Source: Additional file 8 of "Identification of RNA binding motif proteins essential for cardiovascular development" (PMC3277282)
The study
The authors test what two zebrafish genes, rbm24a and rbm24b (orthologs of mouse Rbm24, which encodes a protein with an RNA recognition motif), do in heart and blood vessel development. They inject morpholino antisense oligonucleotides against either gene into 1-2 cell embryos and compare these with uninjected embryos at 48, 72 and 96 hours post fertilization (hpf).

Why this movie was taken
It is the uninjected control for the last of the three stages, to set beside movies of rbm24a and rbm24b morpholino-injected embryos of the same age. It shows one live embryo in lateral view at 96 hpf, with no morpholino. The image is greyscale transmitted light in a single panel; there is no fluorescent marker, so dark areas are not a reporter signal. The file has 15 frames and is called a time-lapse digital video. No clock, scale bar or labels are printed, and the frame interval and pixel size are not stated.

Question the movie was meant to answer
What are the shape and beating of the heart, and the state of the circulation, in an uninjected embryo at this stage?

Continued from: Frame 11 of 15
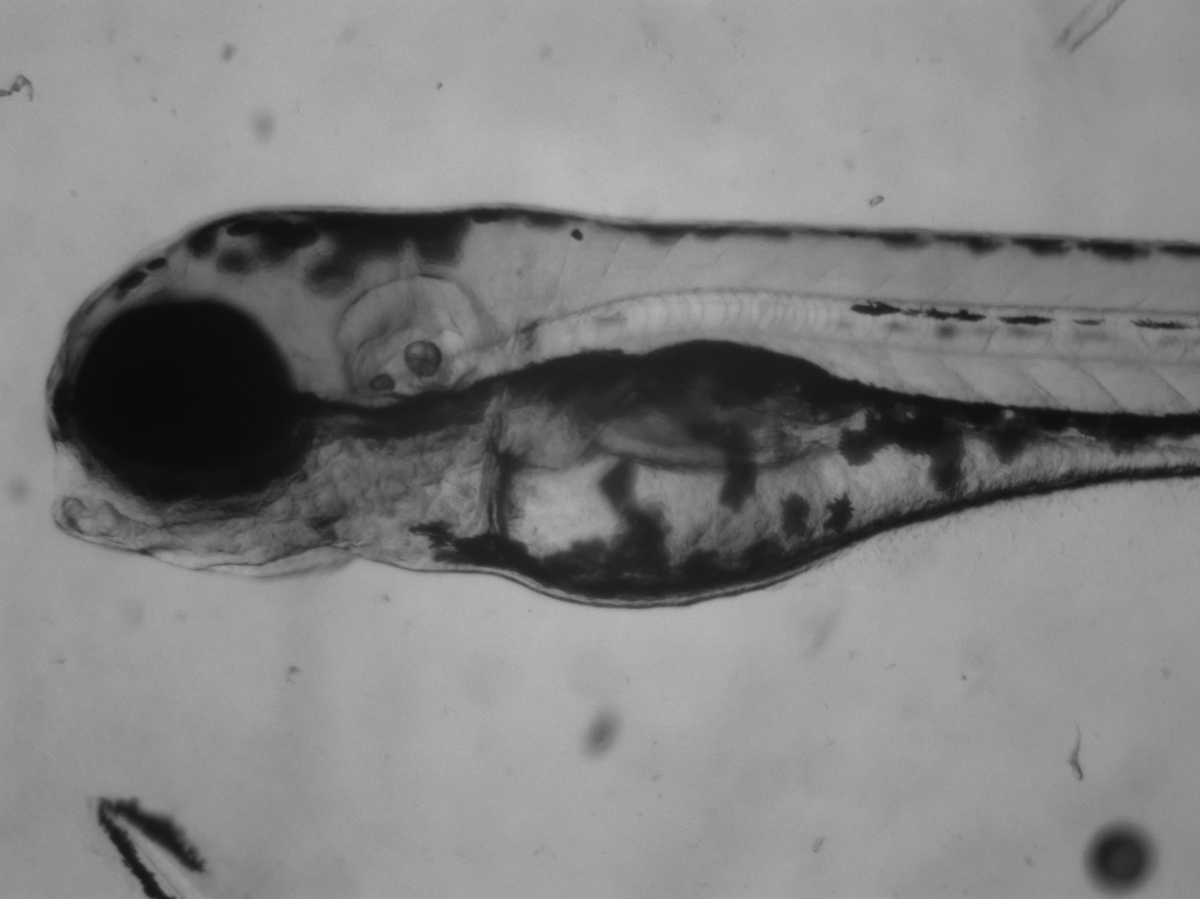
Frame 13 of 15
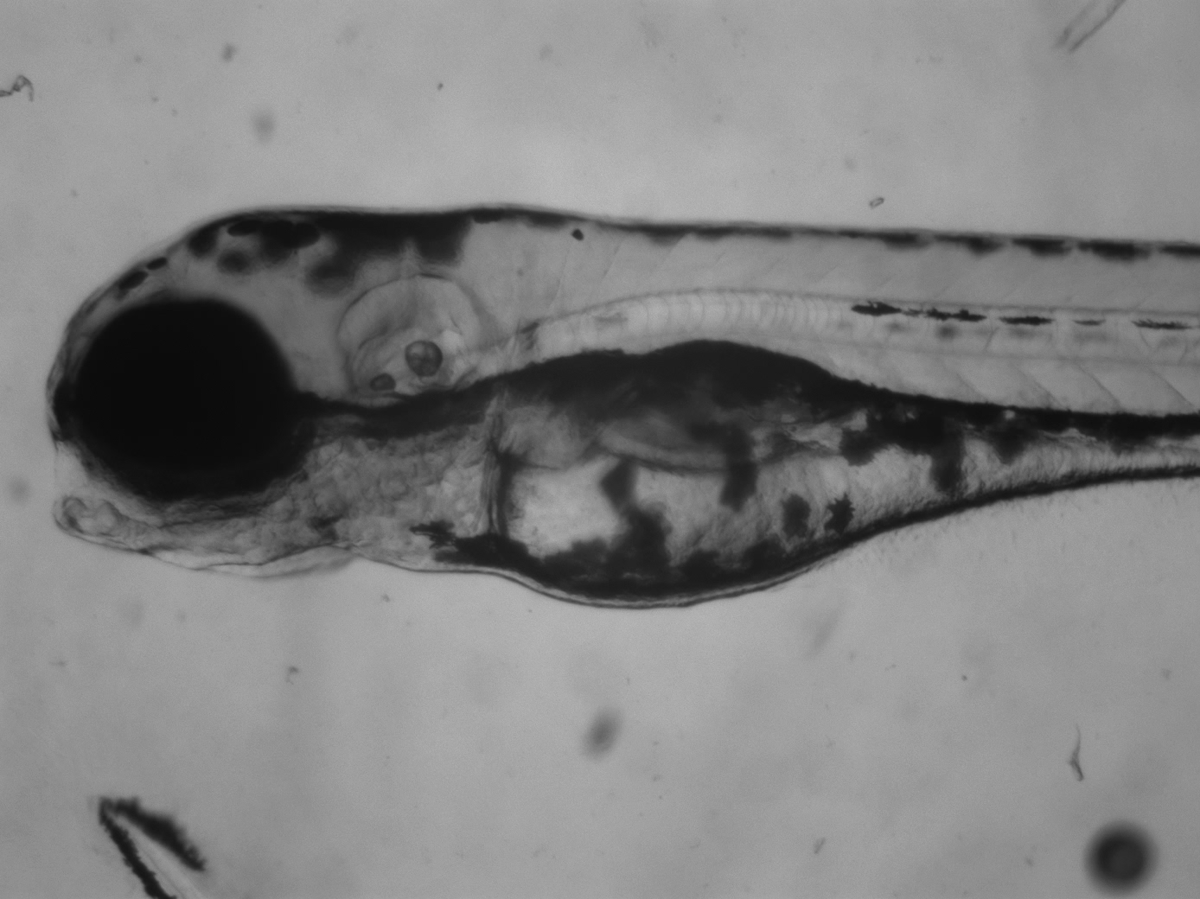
A constriction travels along the gut toward the head. Behind the bar-shaped belly melanophore, the lower gut edge is pinched up most strongly near the hind melanophore cluster in frame 12. By frame 13 the pinch lies closer to the bar and the edge behind it is relaxing. Ahead of it, the gut below and in front of the bar sinks toward the belly, as though fluid were being displaced forward. A moving squeeze with relaxation behind it is a propagating contraction, here running backward along the digestive route. Other work describes such retrograde waves at this age, and suggests that in a fish without a stomach they mix the contents of the front gut (PMC7859111).

Neighbouring melanophores and the notochord keep their positions, so the trunk muscle is not the cause. The heart pocket in front of the girdle lightens again and two pale rounded patches appear in it in frame 13, while blood keeps passing in the dorsal aorta and posterior cardinal vein. The ventral contour shows no pericardial swelling.

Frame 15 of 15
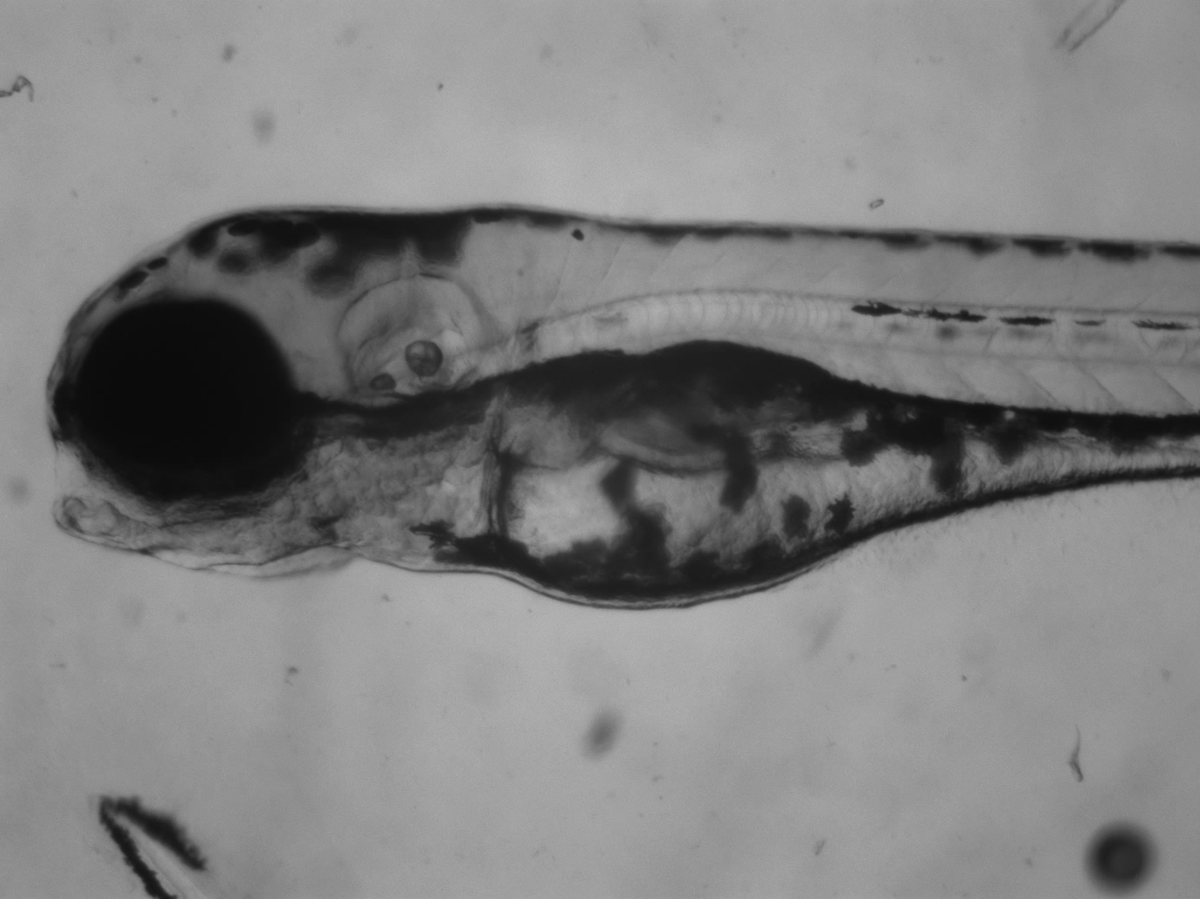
The gut wave reaches the region just behind the bar-shaped belly melanophore and weakens, while the gut behind it relaxes. In frame 14 the pinch is shallower and nearer the bar. By frame 15 the lower edge farther back is almost level again and the wall there looks mottled and folded, probably as it recovers from the squeeze. The gut in front of the bar bulges a little lower than at the start of the interval, consistent with contents being pushed headward. The belly skin shifts only slightly and the notochord stays in place, so a trunk twitch does not explain this.

The heart region shows its clearest late change here: the rear of the pocket brightens and the tissue below and ahead of it darkens, reversing the change of the first frames. That recurrence fits a heart whose neighbouring parts fill and empty in opposition, though the true number of beats is hidden by the unknown frame interval. Blood cells still pass along the dorsal aorta and posterior cardinal vein. The movie ends with a well-formed, perfused control larva free of visible pericardial swelling.

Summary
In a 96 hpf zebrafish, the atrium fills with venous blood and the ventricle drives it through the gill arches to the head and trunk. This uninjected larva has a straight trunk, protruding jaw, otic vesicle with two otoliths, orderly notochord and myotomes, and no pericardial swelling. No interval is given, so timing is by frame number only. Throughout frames 1–15 the tissue between jaw and pectoral girdle, where the heart lies, changed more than any other part of the head. Its rear and front parts changed in opposite directions: the rear darkened to about frame 11 and lightened again by frame 15. In every frame the dorsal aorta and posterior cardinal vein carried a new patchy pattern, as moving blood cells do, while the muscle beside them stayed constant. From frame 9 a constriction arose in the gut and moved toward the head, relaxing behind itself by frame 15, while the gut ahead of it bulged. The trunk muscle showed no twitch.

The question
The movie shows an active heart region and circulation, but not the shape of the chambers. Blood movement is clear in the dorsal aorta and posterior cardinal vein, fainter in intersegmental vessels, at every step. The uninjected 72 hpf larva shows the same vessel pattern, and the severe rbm24b morphant at 96 hpf shows none, although its heart region moves. The opposed changes at the rear and front of the heart pocket, first one way in frames 1–3 and then the other in frames 13–15, fit atrium and ventricle exchanging blood; assigning each chamber is a guess. Gill and jaw tissue hides the walls, so looping cannot be traced. Heart rate, rhythm and flow speed cannot be read, because the interval is unknown and blood cells cannot be matched between frames. The shallow ventral contour contrasts with the ballooned pericardium of both 96 hpf morphants.

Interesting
A gut contraction runs headward from the hind melanophore cluster to just behind the bar-shaped melanophore in frames 9–15. I am confident of the wave and its direction, less so of what drives it. Other work describes retrograde waves at this age that may mix contents in a fish without a stomach (PMC7859111). Kymographs with and without blocking enteric neurons would test whether nerves or muscle alone set its direction.

The slow swing in the heart pocket spans most of the movie, while larval hearts usually beat two to three times a second. The swing may be true beats sampled at nearly the same phase, or one beat filmed fast; I cannot tell which. A gut wave within the same frames favours the first, but only weakly. Recording with a known, fast frame rate would decide.

The jaw makes no evident stroke and the myotomes do not twitch. The larva may be anaesthetised, or simply resting. Anaesthetic can slow the heart, so recording heart rate across doses would show whether it biases comparison with morphants.

No bright, sharply bounded gas bubble is apparent beneath the notochord, where a heavily pigmented dome lies. The swim bladder may not yet be inflated, or the pigment may hide it; my confidence is low. Imaging pigment-free siblings from 96 to 120 hpf would decide.

